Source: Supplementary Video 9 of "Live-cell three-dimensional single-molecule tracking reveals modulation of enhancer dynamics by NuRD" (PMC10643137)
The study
The authors use live-cell single-molecule and locus tracking, with genomic methods, in mouse embryonic stem cells to test what the chromatin-remodelling complex NuRD does to chromatin and enhancers. The NuRD subunit MBD3 links its remodelling and deacetylase parts.

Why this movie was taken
It is an example of imaging one genomic site directly. Live cells express dCas9-GFP, with a single guide RNA targeting DNA repeats near the Nanog enhancer, so the labelled site should appear as a bright spot; unbound dCas9-GFP gives background fluorescence. The cells carry a tamoxifen-inducible MBD3 fusion; whether MBD3 was induced here is not stated. Greyscale, single panel, one 2D plane, 500 ms exposures. The printed clock runs from 0.0 to 199.5 s over 400 frames, about 0.5 s apart. Scale bar 5 µm. A red dot is drawn on a spot in the last frame; the paper does not explain it, but it is probably the tracking software's localisation.

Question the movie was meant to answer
How, if at all, does the labelled site near the Nanog enhancer move over time in a living cell?

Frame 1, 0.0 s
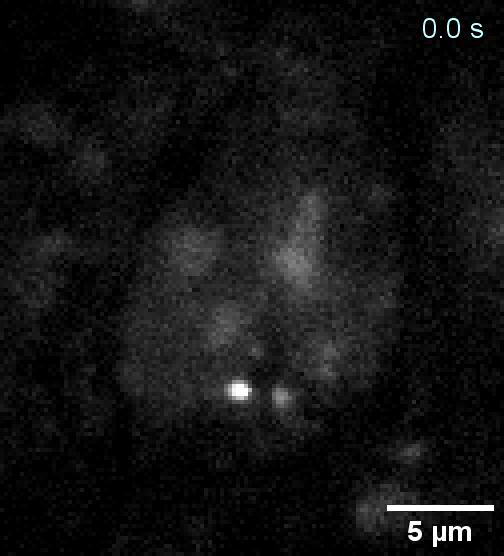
In this mouse embryonic stem cell, catalytically dead Cas9 fused to GFP is guided to DNA repeats near the Nanog enhancer, which helps drive a core pluripotency gene. Many copies bind side by side, so the site outshines the unbound pool without being cut. Chromatin behaves as a crowded polymer: thermal and ATP-dependent forces jostle each locus, while its own fibre and neighbouring chromatin hold it back, so loci usually wander locally and subdiffusively. NuRD, whose remodelling and deacetylase halves are joined by MBD3, could alter that freedom; this movie can show one locus's movement, but not NuRD's effect by itself.

At the start, the nucleus holds a dim haze of unbound dCas9-GFP about 13 µm across, with broader, diffuse patches that are probably nucleoli, where excess dCas9 is known to collect. One compact, intense focus lies toward the nuclear edge, as expected for an occupied repeat array; its apparent width is set largely by optical blur. A fainter focus sits about 2 µm away. It could be the other allele, perhaps slightly out of focus, or off-target binding or a dCas9 aggregate; one plane cannot decide. A single frame also says nothing yet about mobility.

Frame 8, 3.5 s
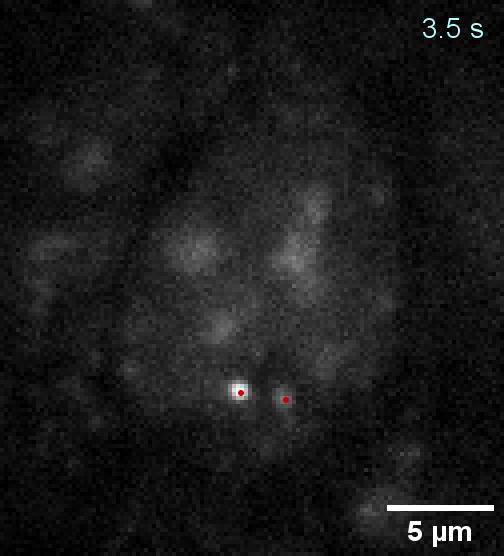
The site near the Nanog enhancer stays confined over these first seconds. The bright dCas9-GFP focus ends within about 0.1 µm of where it began, too little to separate real movement from localisation error by eye. The fainter focus also holds its place about 2 µm away, and the probable nucleoli keep their arrangement, so the nucleus has not visibly drifted or turned. That fits a locus tethered within its chromatin fibre: known chromatin jostling over seconds is often only a few tenths of a micrometre or less, and each 500 ms exposure averages out the fastest part.

The drop in the bright focus's intensity comes in one step after the first frame, while the surrounding haze looks relatively brighter, so display scaling is likelier than loss of dCas9. The tracking marks now fall on both foci, with the fainter missed at 2.0 s while still visible. Being tracked does not make it the second allele, but its persistence argues against a transient cluster.

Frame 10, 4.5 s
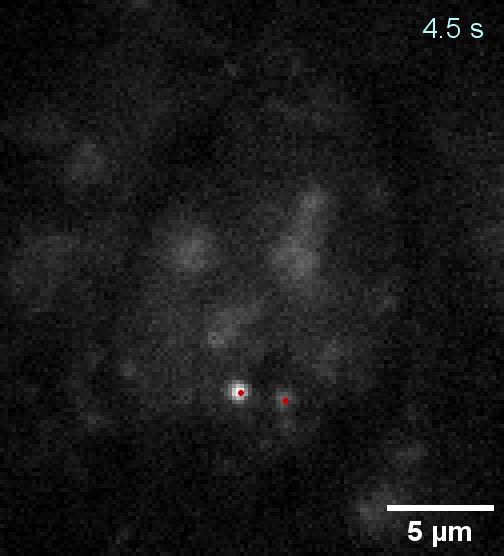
The site near the Nanog enhancer is still held locally. Over this second its dCas9-GFP focus shifts by no more than about 0.1 µm, and the fainter focus by even less, so the pair keeps its roughly 2 µm separation. Neither shift can be told from localisation error, so they neither show nor exclude the small jostling expected of tethered chromatin. The fainter focus again goes unmarked, at 4.0 s, although it remains visible; the gap probably reflects a weak signal near the detection threshold, not dCas9 leaving the DNA.

The diffuse dCas9-GFP haze varies more than the foci do: the probable nucleolus nearest the bright focus looks compact at first and more drawn out by 4.5 s. A whole nucleolus would not be expected to remodel this fast, so photon noise or unbound dCas9 moving through that region is likelier. The other large patches keep their places, again arguing against nuclear drift or rotation.

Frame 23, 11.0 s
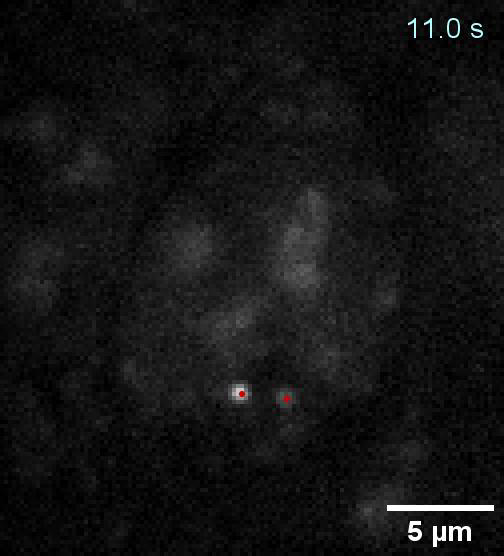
The site near the Nanog enhancer is still confined after 11 s. Its dCas9-GFP focus ends within about 0.1 µm of its place 6.5 s earlier and the fainter focus within about 0.15 µm, with no steady drift and their roughly 2 µm separation kept. Net displacement has hardly grown although this interval is several times longer than the last, as expected if the chromatin fibre and its crowded surroundings restrain the locus. Localisation error could hide slower spreading. The fainter focus again goes unmarked, at 8.0 s, while still visible.

The probable nucleolus nearest the bright focus flickers between compact and drawn-out outlines from one exposure to the next, with no lasting change in size or shape. Photon noise and unbound dCas9 moving through it are enough to explain that, so the nucleolus itself need not be remodelling. The nuclear haze is dimmer by 11.0 s, most simply from GFP photobleaching, though a small focus change is possible.

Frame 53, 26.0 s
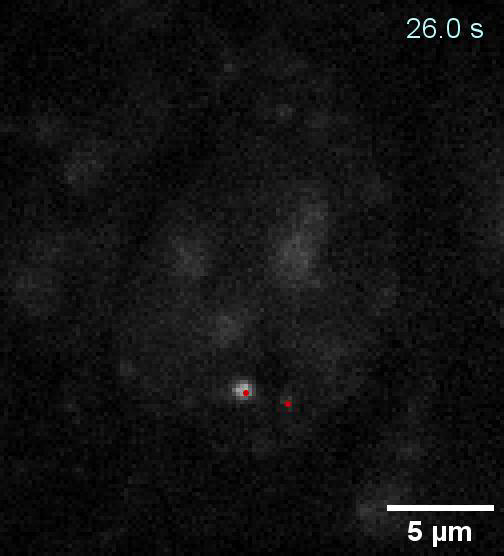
The site near the Nanog enhancer now makes its first large move. Its dCas9-GFP focus barely shifts until 18.5 s, then travels about 0.4 µm toward the fainter focus in some 3.5 s, reaching its farthest point near 22 s. It comes partly back, ending about 0.2 µm from its 11.0 s position. A quiet spell, a quick excursion and a partial return fit a locus jostled by thermal and active forces while its chromatin fibre pulls it back, though one excursion cannot separate these causes.

The fainter focus creeps about 0.25 µm toward the nuclear edge in a different direction. The probable nucleoli hold their places to within about 0.05 µm, so whole-nucleus drift or rotation would not explain both movements; the foci probably move largely independently. The fainter focus is also dimmer and goes unmarked at 18.5 and 23.5 s while still faintly visible. Photobleaching, or drift out of the focal plane, is likelier than loss of dCas9.

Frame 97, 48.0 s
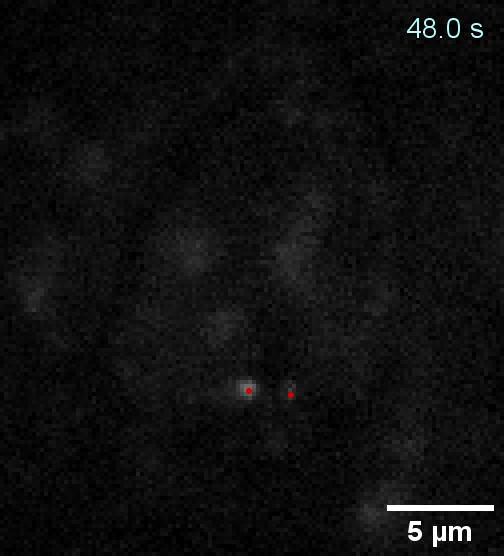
The site near the Nanog enhancer stays confined for another 22 s, but resettles. Its dCas9-GFP focus moves about 0.2 µm toward the fainter one by 33.5 s, slips back by 0.1-0.15 µm for a couple of seconds around 36.5 s, then holds to within about 0.1 µm. This is the side it visited at 22 s, so the partial return I took as elastic pull-back was short-lived. Slow rearrangement of the surrounding chromatin could move the site's average position; the probable nucleoli shift less and not the same way, so nuclear movement is unlikely to explain it.

The fainter focus makes a larger loop. Dim from about 28 s but never quite gone, it wanders away from the bright focus along the nuclear edge and then inward, until the two are about 2.5 µm apart near 40 s. By 48.0 s it has come most of the way back, to about 2 µm from the bright site. Its earlier creep toward the edge was therefore not sustained, although its weak signal makes each position uncertain.

The probable nucleolus nearest the bright focus keeps changing outline without a trend. By 48.0 s the bright focus and haze are clearly dimmer, consistent with photobleaching. The fainter focus has instead regained roughly its 26 s brightness. Bleaching is not reversed like that, so its dim spell fits axial wandering better than lasting loss of dCas9.

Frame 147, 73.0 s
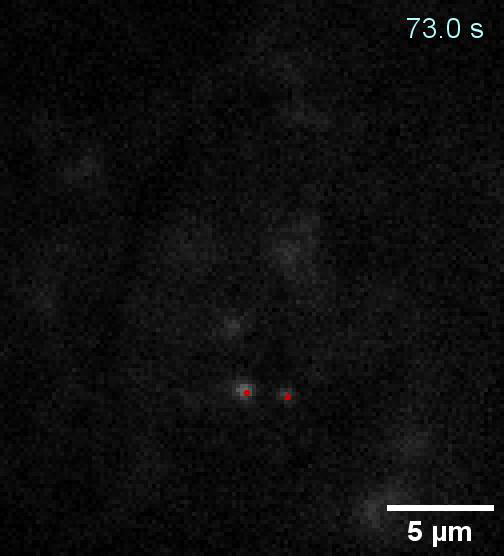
The site near the Nanog enhancer moves little over these 25 s. Its dCas9-GFP focus stays within about 0.15 µm, but it slides slowly, by roughly 0.1 µm, back away from the fainter focus. So the site is held closely without being fixed, as expected if its own fibre and crowded neighbours restrain it while still rearranging a little.

The fainter focus roams more. It moves about 0.3 µm toward the bright focus by 60.5 s, lies nearer the nuclear edge at 64.5 s, then comes most of the way back by 73.0 s. The bright site does not follow, so whole-nucleus movement cannot explain this wandering. Local differences in tethering or crowding might, although its weaker signal also exaggerates apparent movement.

The fainter focus is clearer than at 48.0 s, continuing its recovery, which again points to axial movement or noise behind its earlier dimming. The haze continues to dim overall, consistent with bleaching.

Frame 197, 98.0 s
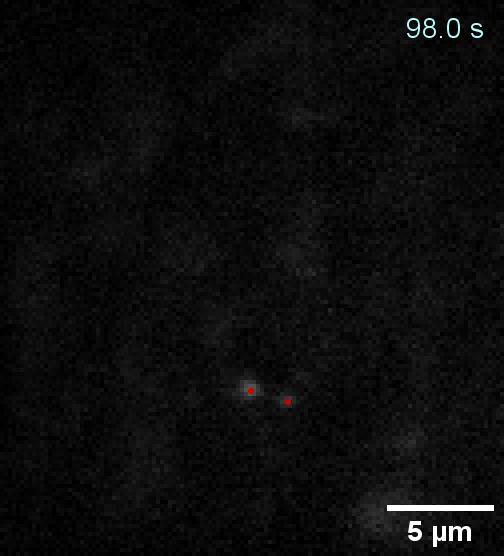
The site near the Nanog enhancer resettles again, so the close hold of the last interval was a pause, not a fixed position. Its dCas9-GFP focus stays within about 0.1 µm until 81.5 s, then shifts about 0.2 µm toward the fainter focus by 89.5 s. It does not quite rest there: after wavering by about 0.1 µm it moves roughly 0.15 µm farther around 93-95 s, then holds to 98.0 s.

The fainter focus moves about 0.3 µm toward the nuclear edge between 81.5 and 85.5 s and stays near there. The two moves overlap in time but differ in direction, leaving the foci about 1.8 µm apart. Turning the whole nucleus enough to reorient the pair this much should visibly sweep the distant nucleoli around, and it does not. A local chromatin rearrangement could move both, but coincidence is equally possible from one event.

The bright focus goes unmarked at 77.0 s despite being obvious, so weak signal cannot explain every tracking gap, as I had assumed. The nucleolar haze keeps fading, consistent with photobleaching, while both foci remain detectable.

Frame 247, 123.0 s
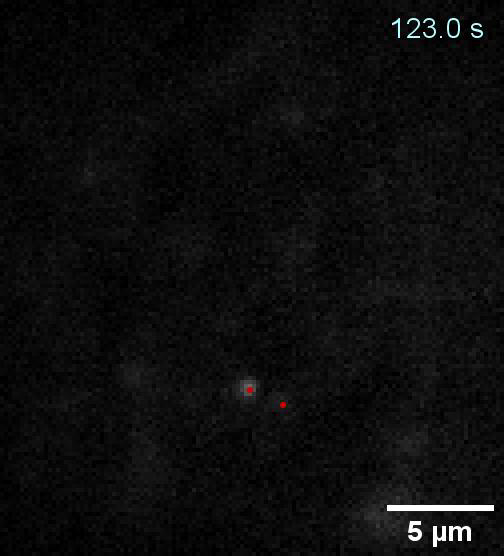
The site near the Nanog enhancer drifts only slightly over these 25 s. Its dCas9-GFP focus moves about 0.2 µm between roughly 103 and 113 s, slowly and partly inward, then comes partly back, ending about 0.1 µm from its 98.0 s position. Tethering and crowding thus continue to hold it within a small region. Quiet spells of ten seconds or more between short shifts now look like its usual pattern, as expected of a locus within a slowly rearranging chromatin environment.

The fainter focus moves farther and sooner, shifting almost 0.4 µm between 102.0 and 106.5 s, partly toward the bright site, then staying roughly there about 1.7 µm away. The bright site drifts at about the same time, but by less and in a partly different direction, so this second near-coincidence leaves open both chance and a local rearrangement that moves both.

The bright focus keeps much of its signal, which fits dCas9 remaining bound to the repeats. The fainter focus is plain but unmarked at 110.5 s, then barely visible at 123.0 s; noise or axial movement is likelier than unbinding.

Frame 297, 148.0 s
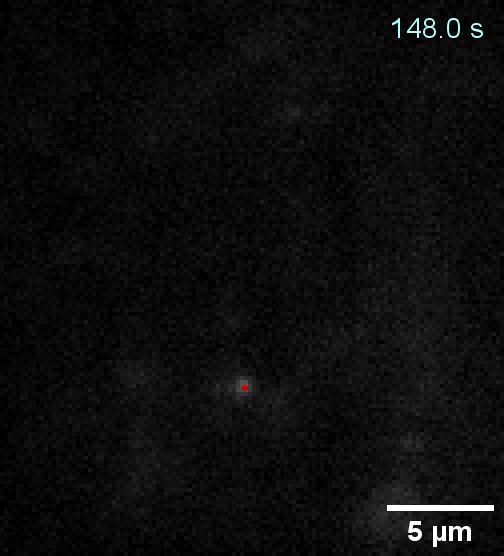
The site near the Nanog enhancer rests, within about 0.1 µm, until about 144.5 s, then shifts quickly, this time away from the fainter focus. Its dCas9-GFP focus moves about 0.2 µm in the last three seconds or so. Its earlier resettling had mostly carried it toward the fainter focus, so this reversal argues against steady drift. It fits back-and-forth wandering within a limited region, with the fibre and its neighbours restraining the site. Whether it will stay at the new position is not yet clear. The probable nucleoli do not make this move, so nuclear drift is an unlikely cause.

The fainter focus varies by about 0.15 µm, roughly 1.6-1.7 µm from the bright site, and fades. From 139.5 s it can no longer be picked out in single exposures, although a faint compact signal persists at its place, when exposures are combined, until about the time the bright site shifts. By 148.0 s only diffuse haze is left there, and a weak diffuse patch has become visible on the opposite side of the bright focus. The bright focus stays compact, so a focus change across the whole cell is unlikely. Local axial movement, with photobleaching lowering an already weak signal, is probable; dCas9 loss cannot be excluded.

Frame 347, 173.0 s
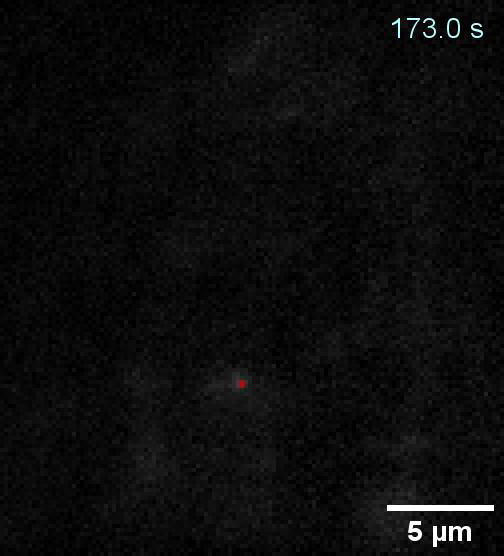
The site near the Nanog enhancer does not go back, answering the question left open last time. Its dCas9-GFP focus completes its shift with about another 0.1 µm by 153 s, then varies by only about 0.1 µm until 169 s, so that move was a resettling, not another brief excursion. Near 170-171 s it steps again, lying about 0.2 µm farther on by 173.0 s, mostly inward and again roughly away from where the fainter focus was last clear. This could be another short step permitted by a rearranging chromatin neighbourhood, but the focus is now dimmer and less compact, so localisation is less certain. The probable nucleoli, very faint by now, are displaced on average by about 0.05 µm the same way, too little to account for the step. Since early in the movie, however, they have moved some 0.2-0.3 µm in the direction of the bright site's slow inward drift, so slow nuclear movement probably explains much of that drift.

The bright focus is plain but unmarked at 169.0 s, another tracking gap without dCas9 loss. Its fading fits photobleaching, perhaps with axial movement. The fainter focus does not clearly return; weak haze near its last place at 160.5 and 169.0 s is too diffuse to establish that the fainter site is still labelled. The diffuse patch persists on the opposite side of the bright site.

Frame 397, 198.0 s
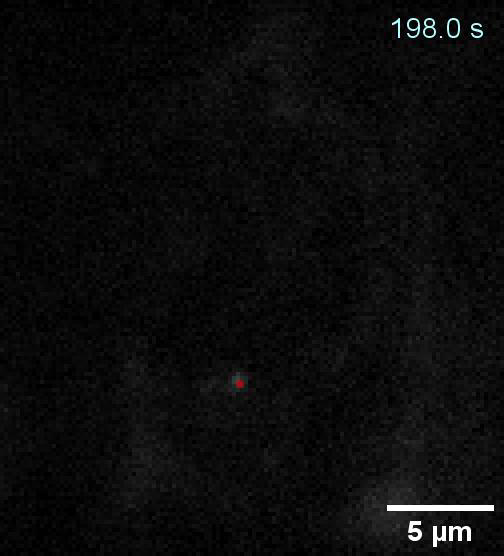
The site near the Nanog enhancer stays close to the position it had reached by 173.0 s. Its dCas9-GFP focus wanders slowly by 0.15-0.2 µm, outward again by about 183 s and back inward by about 190 s, with no net drift, so the last step was another resettling. The focus regains brightness and compactness by about 182 s. Its blurred look at 173.0 s was therefore probably noise or brief axial movement, since photobleaching does not reverse, and its persistence fits dCas9 still occupying the repeats.

The fainter focus does not return. The diffuse trace beside the bright site lies on the side opposite its last position, so it is not the same focus. The nucleoplasm and probable nucleoli are almost bleached to background; the diffuse patches that still stand out lie outside the nucleus and hold nearly steady, so they say nothing about dCas9 on chromatin.

Over nearly 200 s, this locus alternates quieter spells with shifts of a few tenths of a micrometre, some reversing, as expected of restrained chromatin. One cell cannot show what NuRD contributes.

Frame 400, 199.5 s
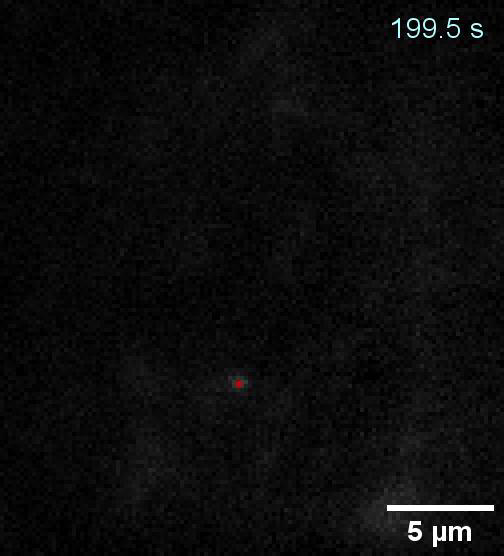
The site near the Nanog enhancer does not visibly move in the last 1.5 s. Its dCas9-GFP focus stays compact and is marked in every exposure, and its position varies by less than about 0.1 µm. This extends its stay here and fits a locus still held by its fibre and crowded neighbours, though so short an interval adds little about slower wandering.

The diffuse trace beside it changes shape between exposures and has almost gone by 199.5 s. It lies on the far side of the bright site from where the fainter focus was lost, so it is not that site coming back. The nuclear haze only flickers, as expected of residual dCas9-GFP and photon noise in a bleached cell. The bright focus still stands out from it, so enough dCas9 with unbleached GFP remains on the repeats to report the site's position to the end.

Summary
In this mouse embryonic stem cell, many copies of dCas9-GFP bind repeats near the Nanog enhancer, so the site stands out from the unbound nuclear pool. Thermal and probably ATP-dependent forces jostle such a site, while its own fibre and crowded neighbours restrain it.

The bright focus, taken as the labelled site, hardly moves for 18.5 s, then makes an excursion of about 0.4 µm by 22 s and partly returns. It resettles by 33.5 s and again between 81.5 and 95 s, toward a fainter focus about 2 µm away. It shifts back away from about 144.5 s, completing that move by 153 s, steps once more near 171 s and stays near there to 199.5 s, ending about 0.4 µm from its start. The probable nucleoli drift some 0.25-0.35 µm in the direction of that net displacement, so slow nuclear movement probably accounts for much of it. The fainter focus wanders more, looping out to about 2.5 µm from the bright one near 40 s, and is lost from single exposures at 139.5 s. The haze and bright focus dim, mostly from probable photobleaching, but the bright focus stays detectable, so enough labelled dCas9 remains on the repeats to report its position.

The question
The movie answers this partly. The labelled site moves, but only locally: the bright focus stays within a region about 0.6 µm across for nearly 200 s, with quieter spells between shifts of 0.2-0.4 µm. The frames at 0.0, 11.0, 73.0, 148.0 and 199.5 s show the small range; those around 22, 89.5 and 148.0 s show the shifts, and the last reverses earlier ones. The rapid shifts at 18.5-22 s and 144.5-153 s are not shared by the nucleoli, so they belong to the locus; the slow inward drift largely is shared. Sustained movements near 0.1 µm exceed the error of a single localisation, roughly 0.02-0.04 µm while the focus is bright, but axial motion is unseen. The mean squared displacement grows more slowly than in free diffusion but has not levelled off by 50 s, so the track shows restraint, not a fixed boundary. One cell cannot establish a subdiffusion exponent, enhancer activity or NuRD's effect, and MBD3 status is not stated.

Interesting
First, the bright site alternates quiet spells with short steps. Its displacements over 1-5 s are more uneven than simulated stationary subdiffusive walks of the same length give, so the steps are probably more than the eye finding patterns in random wandering. Its chromatin neighbourhood might rearrange intermittently, through loop extrusion, transcription or remodelling; at the mouse Sox2 locus, transcription and loop extrusion are both known to affect mobility [PMC10462181]. Confidence is moderate that the motion is uneven, low for its cause. Many tracks, corrected for nuclear movement, could be compared with fixed-cell controls, with and without ATP depletion, acute cohesin loss or MBD3 induction.

Second, the fainter focus roams farther than the bright one. It may be the second allele: the paper's track movie follows both foci, and its Tbx3-enhancer movie also shows two unequal foci in one nucleus. If so, the two copies may differ in tethering or activity. Confidence is low to moderate for its identity and low for a difference, because weak signal exaggerates movement. DNA FISH, allele-specific tags and nascent Nanog RNA imaging, with tracks matched for brightness, would test this.

Third, the fainter focus fades from single exposures at 139.5 s, and combined exposures keep it only to about 145 s, when the bright site shifts and a diffuse patch appears on its other side. The bright focus stays compact. Slight local tilting or axial movement plus bleaching is probable, since the fainter focus had already dimmed and recovered between about 28 and 48 s; dCas9 loss is possible. Confidence is moderate that the loss is local, but low for its cause. Three-dimensional imaging and photobleaching recovery at each focus would separate these.

